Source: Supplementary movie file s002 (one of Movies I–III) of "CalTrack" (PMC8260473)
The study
The authors wrote an open-source MatLab program that finds heart muscle cells in fluorescence videos, extracts each cell's calcium signal and measures it. They test it on simulated traces, isolated adult guinea pig cardiomyocytes and human stem cell-derived cardiomyocytes, with drugs and with cardiomyopathy variants.

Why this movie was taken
It appears to be an example of low-magnification input, with many cells in one field. From its look it is probably isolated adult guinea pig left ventricular cardiomyocytes carrying the red calcium indicator RGECO (brighter when calcium rises); this is inferred. Such cells were electrically paced at 0.5 Hz, at 37 °C, and filmed at 25 frames per second. Genotype (wild-type or troponin I R145G) and any drug treatment are not stated for this file. The program is designed to keep elongated cells and exclude rounded ones, which the authors regard as dead. Single panel; no clock or scale bar.

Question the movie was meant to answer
How does the calcium signal of each cell in the field behave over time, and does it differ between cells?

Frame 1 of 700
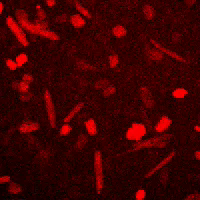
These are probably adult guinea pig ventricular cardiomyocytes, separated from their neighbours and carrying the calcium indicator RGECO, so each must handle calcium on its own. The recording fits: 700 frames at 25 per second is 28 s, the length used for RGECO guinea pig myocytes paced at 0.5 Hz in related work (PMC6485313). In such cells, a pacing pulse depolarises the membrane and L-type channels admit a little calcium, which opens ryanodine receptors on the sarcoplasmic reticulum. The released calcium binds troponin and the sarcomeres shorten; SERCA and the sodium-calcium exchanger then clear it, and the cell relaxes. At 0.5 Hz this should repeat every 2 s, about 50 frames, and the movie asks whether every cell follows, and with the same size and timing.

At this moment the field holds two populations. About ten slender rods keep the elongated shape of intact myocytes, whose myofibrils run lengthwise, and they show moderate RGECO signal. Many rounded or stubby cells have lost that shape, and several are the brightest here, at the recording's ceiling. Some may be hypercontracted and calcium-flooded after membrane damage, but greater thickness, more indicator or an end-on view would look the same. Faint blurred cells probably lie out of focus. Brightness also differs among the rods and is highest in the outer rod of the upper-left pair, but one frame cannot separate indicator loading from calcium, or rest from a transient.

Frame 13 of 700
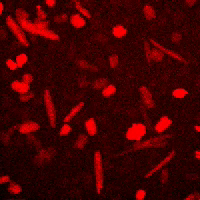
Most cells now fire a calcium transient together, which fits a shared pacing pulse because the separated myocytes have no junctions to carry a wave. RGECO signal jumps within about 80 ms, between frames 7 and 9, and stays high. This speed fits ryanodine-receptor release from the sarcoplasmic reticulum; the indicator's own kinetics probably slow the visible rise. The slight dimming before the jump is shared by empty background and by a cell that never responds, so it is probably bleaching or lamp settling, not calcium.

The outer upper-left rod breaks step. Its signal is already near transient level along its whole length at frame 1, sinks a little by frame 7, and the shared pulse adds only a small step. It has probably released calcium just before the recording, out of turn with its neighbours.

The other responses are unequal. The leftmost cell of the left-hand cluster and a rounded mid-field cell brighten most, roughly two-fold or more, two rounded cells near the top also step up clearly, and slender rods rise modestly. Faint cells emerge as well, so they cycle although dim. One small stubby cell at upper centre shows no rise. The brightest cells are clipped in their centres, but most of their rims brighten with the beat, so many rounded cells are excitable. No rod shortens clearly.

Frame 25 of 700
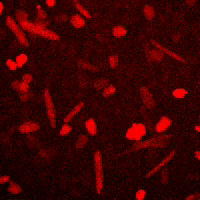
The myocytes are now clearing the calcium they released. RGECO signal falls to about half of its rise in roughly half a second, far slower than the roughly 80 ms upstroke. Release is a brief burst through open channels, whereas removal depends on pumping: SERCA refills the sarcoplasmic reticulum and the sodium-calcium exchanger, put at about 30% of the calcium flux in guinea pig (PMC6036197), exports the rest. Calcium unbinding from RGECO and troponin probably slows the visible decay further.

Clearance runs at different speeds. By frame 25 the leftmost cell of the left-hand cluster keeps only about a sixth of its rise and the faint cells at lower left are nearly back to dim. The rods keep about a third: they dim modestly in absolute terms mainly because they rose modestly, not because they fail to clear. The rounded mid-field cell and a rounded cell in the lower-left corner still keep nearly half. The outer upper-left rod, which began high, falls with the rest. The small stubby upper-centre cell stays nearly steady.

The two rounded cells near the top, which rose with the beat, now dim. The brightest cells remain clipped in their centres, yet rims of the upper-left pair and of the large mid-right cell fade too, so these cells probably cycle calcium. No rod clearly changes length.

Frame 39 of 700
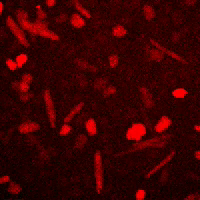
The myocytes are in the late, slow part of calcium removal, approaching diastole. Most cells dim only slightly over this 0.56 s, because the pumps usually slow as free calcium falls and they near balance with leak. Reaching low calcium lets troponin release its calcium and the sarcomeres relax, while SERCA reloads the store for the next beat.

The rounded mid-field cell runs behind its neighbours. Nearly half of its rise was left at frame 25, when the leftmost cluster cell kept only about a sixth, and it now drops steadily to near rest by about frame 37. It is not alone: the rounded cell in the lower-left corner falls along almost the same course. Weaker SERCA or exchanger activity, a longer action potential, a larger calcium load, or more indicator buffering could each explain the lag. The mid-field cell also reaches the recording's ceiling, which flattens its peak and can stretch its apparent duration, but the corner cell stays below it and lags just the same. The small stubby upper-centre cell stays nearly steady, so the drop is not a field-wide loss of light.

No new transient appears. If pacing is 0.5 Hz, the next is due near frame 57 to 59. The rods keep their length.

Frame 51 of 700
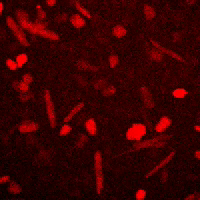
The myocytes are now resting in diastole, and their RGECO signal barely changes over this 0.48 s. Any further fall, as in the left-hand cluster, is hardly larger than the flicker between frames. A level this flat suggests that removal by SERCA and the sodium-calcium exchanger now roughly balances leak from the store and entry across the membrane. The lagging mid-field cell has levelled off too, so its clearance was slow but finished before the next expected beat.

The outer upper-left rod now rests well below its level at frame 1. That level was therefore raised calcium and not simply heavy indicator loading, so this rod had released calcium shortly before the shared beat. Its own transient dies away well within a 2 s interval, so a paced beat 2 s earlier would not explain it; a spontaneous or mistimed release is more likely.

During this rest no cell fires on its own, and no wave crosses a rod. In other work, overloaded stores often release calcium spontaneously between beats, so the quiet gives no sign of such overload now, though faint or saturated cells could hide small events. The brightness differences that persist at rest probably reflect indicator content and cell thickness as well as resting calcium.

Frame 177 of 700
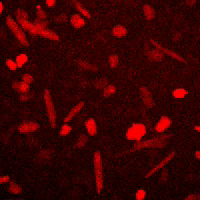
The myocytes keep beating on a steady calcium cycle, probably paced. Since frame 51 they have released calcium three more times, with upstrokes at frames 59, 109 and 159, each 50 frames (2 s) after the last and none skipped. RGECO is still at its resting level at frame 157 and high across the responsive cells by 159 to 161.

The outer upper-left rod now fires with the others on every beat and rests quietly between them, so its mistimed start was a single event, not a separate rhythm.

Each cell repeats its own pattern. The leftmost cell of the left-hand cluster brightens strongly and has largely faded by 171 to 175, whereas the rounded mid-field cell is still raised at 177, as it was at 127. That repeated lag points to a lasting difference in calcium handling or indicator buffering. The stubby upper-centre cell again shows no response, and rods rise modestly without clear shortening.

Pre-beat signal at 157 resembles 51, so calcium entry and removal probably balance over each beat, with no obvious diastolic build-up.

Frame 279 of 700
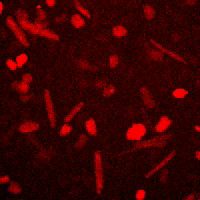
The myocytes keep to the same 2 s cycle, and this stretch strengthens the case for pacing. They release calcium at frames 209 and 259, exactly four and five periods of 50 frames after the first upstroke, with RGECO back at rest from about frame 241 until 257. The falling signal at 229 therefore matches that at 279, since both lie 20 frames after an upstroke. No extra release appears in either diastole, so the stores still show no sign of overload.

Cell differences persist. The leftmost cell of the left-hand cluster flares by 259 and has mostly cleared by 273, while the rounded mid-field cell stays high then and drops to about a fifth of its rise by 279. It is dimmer than at 177 only because 279 falls slightly later after its upstroke, when this cell is in its steep fall. The stubby upper-centre cell remains unresponsive. With resting signal and rod shapes essentially unchanged, the readable cells probably restore their calcium balance each beat without obvious rundown.

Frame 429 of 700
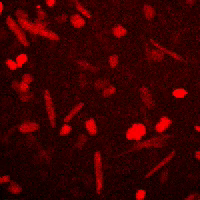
The myocytes are still following a regular 2 s beat, with upstrokes at frames 309, 359 and 409, and their calcium balance looks unchanged. Frame 429 falls exactly three periods after 279, and at this matched phase RGECO levels are closely similar; the rounded cells near the top show no measurable loss of resting signal, so bleaching is slight. Uncoupled cells beating on their own would probably have drifted apart by now, yet all readable cells still start together, so a shared pulse remains the best explanation.

The leftmost cell of the left-hand cluster again flares by 409 and keeps only about a quarter of its rise at 423, while the rounded mid-field cell keeps about two-thirds at 423 and drops by 429. Its matching level at 279 supports beat phase as the reason it was dimmer then than at 177.

Odd and even beats, counting from the first, show no strong-weak alternation. Sarcoplasmic reticulum stores therefore probably refill adequately between beats.

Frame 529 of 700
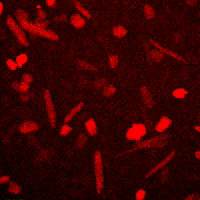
The myocytes hold the same paced rhythm and calcium balance: at matched beat phase, RGECO levels and cell shapes at frame 529 closely resemble those at 429. They release calcium at frames 459 and 509; the latter is ten beats after the first, so the mean period is 2.00 s, a close fit to a shared 0.5 Hz pulse.

Calcium handling remains a property of each cell. In the left-hand cluster every member fires on each beat, but by very different amounts. The leftmost cell goes from very dim to bright by 509, more than tripling above background, and has largely cleared by 523 to 525. The rounded cell touching it above is bright at rest and rises by only about a quarter, much as the slender rods do, so it looks almost steady beside its neighbour although it is beating. Contact or overlap therefore does not equalise their calcium signals. Unequal loading alone should scale rest and peak together, so it poorly explains the leftmost cell's large relative rise; release size, resting calcium or indicator buffering probably also differ. The rounded mid-field cell again clears late, between 523 and 529.

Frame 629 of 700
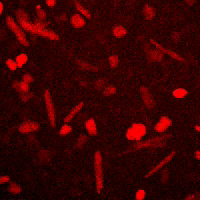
The myocytes have kept their calcium cycle essentially unchanged over two more pacing periods, with upstrokes at frames 559 and 609. At matched beat phase, RGECO levels and cell shapes at frame 629 closely resemble those at 529. Resting signal in the rounded cells near the top and in the stubby upper-centre cell shows no sustained fall, only flicker, so neither bleaching nor diastolic calcium is drifting measurably. The stubby cell still shows no transient.

The cells still clear calcium at different speeds. The leftmost cell of the left-hand cluster has largely faded by 623, while the upper-left rods keep nearly half of their rise and the rounded mid-field cell stays raised until 623 to 629, as does the rounded cell in the lower-left corner. A shared trigger therefore sets when release begins, but each cell's action potential, pumps, calcium load and indicator buffering probably set how long it lasts. Strong repeated transients in rounded cells also mean that shape alone does not identify a dead myocyte here.

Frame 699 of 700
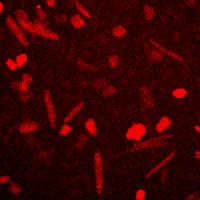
The myocytes complete one more beat and end the recording back in diastole, with calcium removal again balancing release. Responsive cells rest through frame 655 and show high RGECO signal by 661, as expected for the thirteenth beat after the first. That puts the mean period at 1.99 to 2.01 s and further favours a shared pacing pulse. The dimmer look at 699 than at 629 is mostly beat phase, because resting levels closely match those at 649, one cycle earlier. No extra release appears in the sampled rest from 687 to 699.

Each cell repeats its own time course. The leftmost cell of the left-hand cluster has largely cleared by 674, while the rounded mid-field cell stays bright until then and drops by 680. The stubby upper-centre cell still shows no clear transient.

Pacing therefore probably sets the shared timing, while release, clearance and buffering shape each response. With genotype and treatment unknown, these differences cannot be assigned to a mutation or drug.

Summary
These myocytes, probably paced adult guinea pig ventricular cells, run a repeating calcium cycle. In such cells, depolarisation opens L-type channels and ryanodine receptors release stored calcium; SERCA and the sodium-calcium exchanger then remove it. RGECO first jumps within about 80 ms, between frames 7 and 9 (about 0.3 s), in nearly all readable cells together. It falls to half in roughly 0.4 to 0.65 s, depending on the cell, and most cells are at rest by frames 39 to 51.

Fourteen transients follow, from frame 9 to frame 659 (0.3 to 26 s), exactly 50 frames or 2.00 s apart and none skipped, matching 0.5 Hz. In cells whose peaks stay below the recording's ceiling, amplitude varies by only a few per cent to about a tenth from beat to beat and resting signal stays flat after the first beat, so release and removal probably balance. One rod began out of step, but no spontaneous release, alternation or clear rundown appeared afterwards. Rods drew in by at most about 1 to 4% of their length, too near the resolution to call contraction.

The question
The movie answers this partly. Most readable cells share one rhythm but differ in the size and duration of their calcium transient. The leftmost cell of the left-hand cluster more than triples above background and keeps about a sixth of its rise 0.64 s after the upstroke. The rounded mid-field cell, and another in the lower-left corner, then still keep about half (frames 25, 175, 675). Slender rods rise by roughly 20 to 40%. The stubby upper-centre cell and a rounded cell at the bottom edge show no transient. These patterns recur, as matched frames 429, 529 and 629 show.

The brightest cells are clipped, so their peaks are lost, yet rims of the upper-left pair and of the large mid-right cell brighten on each beat, so they cycle too. The leftmost and mid-field cells also clip at peak, so their rises are minimum values. Fluorescence is uncalibrated, so I cannot rank true calcium levels, and unknown genotype and treatment prevent assigning a cause.

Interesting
First, rounded or stubby cells with strong, regular transients are still excitable, so shape alone does not mark death. They may be partly contracted or injured, or rods seen end-on. I am confident they cycle, but unsure of their state. A viability dye with z-stacks and sarcomere imaging would test this.

Second, the mid-field and lower-left corner cells repeatedly hold calcium high and clear late under the same apparent trigger. Clipping could stretch the first but not the second. Weaker SERCA or exchanger activity, a longer action potential, or more indicator buffering could cause it. The lag is clear, its cause is not. Voltage imaging, caffeine-induced release with and without sodium-calcium exchange, and a low-affinity dye would separate these.

Third, the outer upper-left rod enters the movie with RGECO near transient level along its whole length, gains little from the first shared beat, then settles and follows all later beats. It probably released calcium spontaneously just before recording; a mistimed stimulus response or a disturbance as filming began is also possible. I am confident its calcium was raised, since its signal fell far more than its neighbours' early dimming, but not of the trigger. Longer recordings that include the seconds before and after pacing, with line scans for waves, would test it.

